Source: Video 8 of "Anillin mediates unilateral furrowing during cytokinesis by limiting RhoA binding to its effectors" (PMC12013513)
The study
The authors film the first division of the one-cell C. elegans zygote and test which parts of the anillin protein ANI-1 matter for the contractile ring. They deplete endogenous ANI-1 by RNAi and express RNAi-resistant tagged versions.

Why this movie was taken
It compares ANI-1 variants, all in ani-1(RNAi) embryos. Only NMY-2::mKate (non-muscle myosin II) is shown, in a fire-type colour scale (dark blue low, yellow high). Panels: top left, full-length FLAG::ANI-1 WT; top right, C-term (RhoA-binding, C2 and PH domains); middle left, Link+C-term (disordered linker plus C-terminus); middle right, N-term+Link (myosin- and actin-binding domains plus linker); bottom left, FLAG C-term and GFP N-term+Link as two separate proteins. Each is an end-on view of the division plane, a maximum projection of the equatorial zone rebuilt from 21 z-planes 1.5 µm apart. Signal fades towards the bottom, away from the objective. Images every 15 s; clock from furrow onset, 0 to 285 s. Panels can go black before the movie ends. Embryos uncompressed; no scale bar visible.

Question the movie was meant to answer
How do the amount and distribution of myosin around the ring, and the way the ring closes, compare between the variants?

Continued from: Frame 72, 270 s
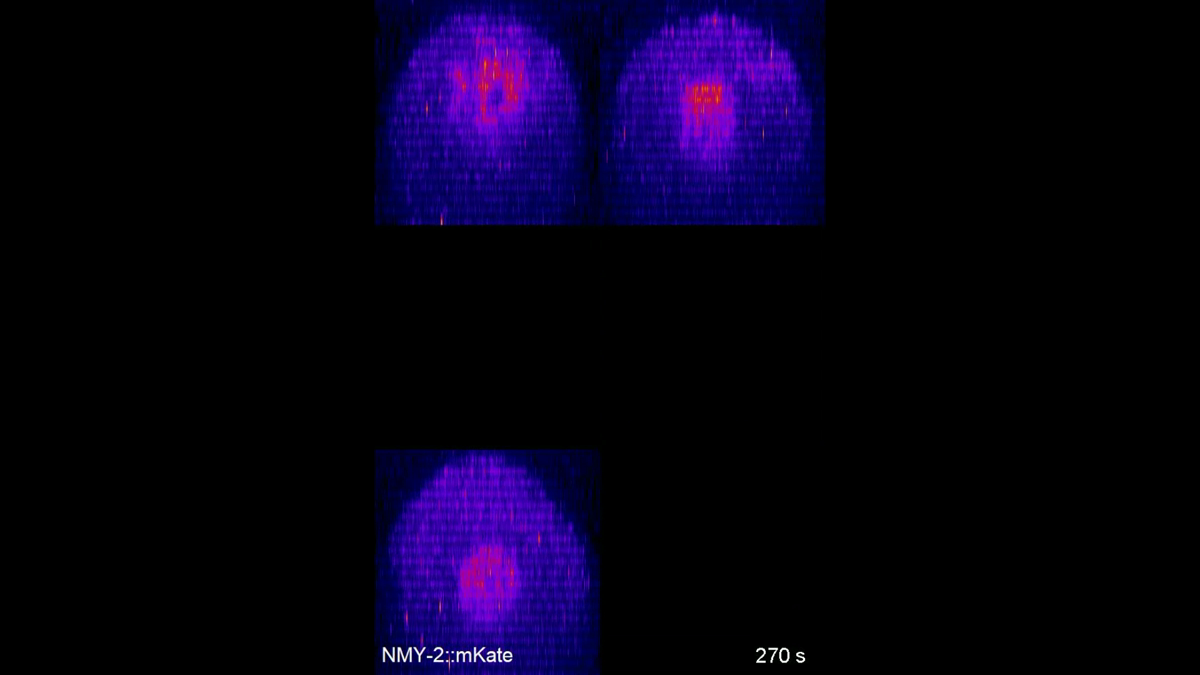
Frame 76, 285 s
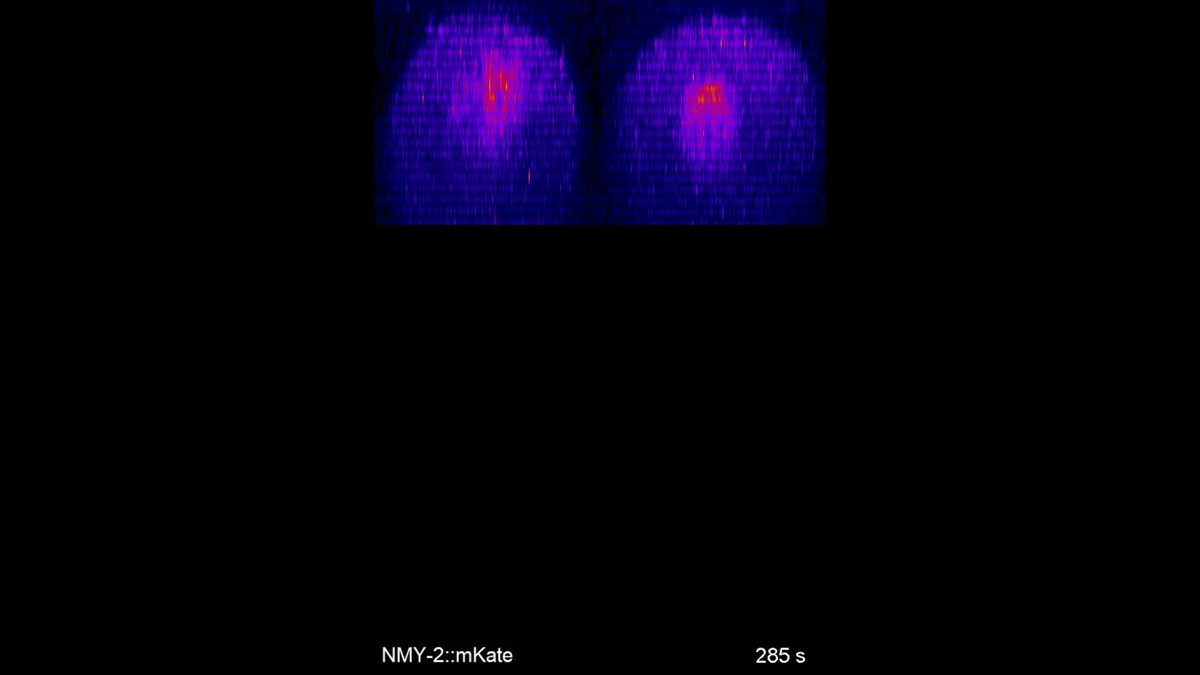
The WT zygote now brings its ring to closure, or very near it: the flanks meet and the gap seen at 270 s collapses into a narrow myosin streak with no clear opening. A thin slit could remain, since the streak is stretched along the poorly resolved depth axis. WT thus reaches this point about 30 s after C-term. It closes off the lateral midline by about 7% of the cell's width, whereas C-term myosin sits within about 5%, on the other side. Depth fading cannot explain a sideways offset, so the early one-sidedness probably leaves a small mark despite the recentring. An unperturbed control in the companion film ends about a quarter of the width off-centre, so this WT zygote is only mildly eccentric sideways, perhaps because part of its bias lies along the depth axis. The lateral WT patch fades to a diffuse haze.

C-term myosin remains a compact near-side cap, little changed, probably around the unlabelled midzone. The two-protein recording has ended. Overall, anillin's domains seem to shape ring geometry and myosin level more than basic closure, though each variant is one embryo.

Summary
The zygote divides by tightening an equatorial actomyosin ring; active RhoA is known to recruit NMY-2 myosin, and anillin can link myosin, actin, RhoA and membrane. At 0 s all five rings are full-sized, with patchy cortical myosin, strongest in C-term. Patches join into bands by about 30-75 s, when C-term leads constriction. By 120 s all rings constrict: WT and Link+C-term off-centre, C-term and two-protein nearly concentric, N-term+Link slightly offset and brightest. N-term+Link then constricts rapidly, and by 180 s it nearly matches C-term in size, while WT remains widest. Ring myosin falls as rings shorten, although N-term+Link flanks still grow denser to 180 s, which fits loss coupled to constriction, with bleaching and depth contributing. By 255 s C-term and Link+C-term lack clear openings, whereas WT still has one; N-term+Link has ended unresolved. The two-protein opening disappears around 270 s, and WT closes to a narrow streak at 285 s, slightly toward one side.

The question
The movie answers partly. N-term+Link accumulates by far the most myosin (peak about 150-165 s), in a continuous arc. In companion films, zygotes depleted of ANI-1 without a transgene build a similar bright band and close concentrically, so N-term+Link probably behaves like anillin loss rather than retaining myosin. C-term starts with the strongest arc but peaks lower; Link+C-term stays sparse early, matches WT by 150 s, then collects myosin on one flank; the two-protein zygote makes a fairly even band that dims. WT is patchy and closes late and one-sided. Link+C-term shares that eccentricity (120-150 s), whereas C-term and two-protein rings are nearly concentric. One-sidedness therefore tracks the linker joined to the C-terminus and does not need the N-terminus here. One embryo each, unknown expression levels, unknown rotation of the embryo about its long axis and depth fading prevent firm ranking; N-term+Link completion is unseen.

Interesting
1. In Link+C-term, the flank with most myosin at 180 s is not the one moving inward most. Local tension, crosslinking or resistance may matter more than motor number. Moderate confidence in the observation, low in the cause. Test by laser-cutting opposite flanks and measuring recoil with actin labelled, in many embryos.

2. WT changes which side leads: the far side and one flank advance early, then the near arc leads from about 210-255 s. A similar switch is known in normal zygotes (PMC6063732), so timing around the ring is probably restored by full-length ANI-1. Moderate confidence, since depth resolution is poor. Test by tracking leading and lagging sides in many uncompressed zygotes of each variant, with the spindle midzone labelled or disrupted.

3. Myosin level and geometry separate: C-term closes concentrically, like anillin loss, yet peaks well below N-term+Link. In the cortical companion film, C-term also has a dimmer band than ANI-1 depletion, whereas a C-term variant labelled RBM, presumably unable to bind RhoA, is brightest. The C-terminus may restrain myosin by binding active RhoA, while the linker is needed for one-sidedness. Moderate confidence in the contrast, low in the cause. Test by titrating C-term with and without RhoA binding, and imaging active RhoA and Rho kinase together.

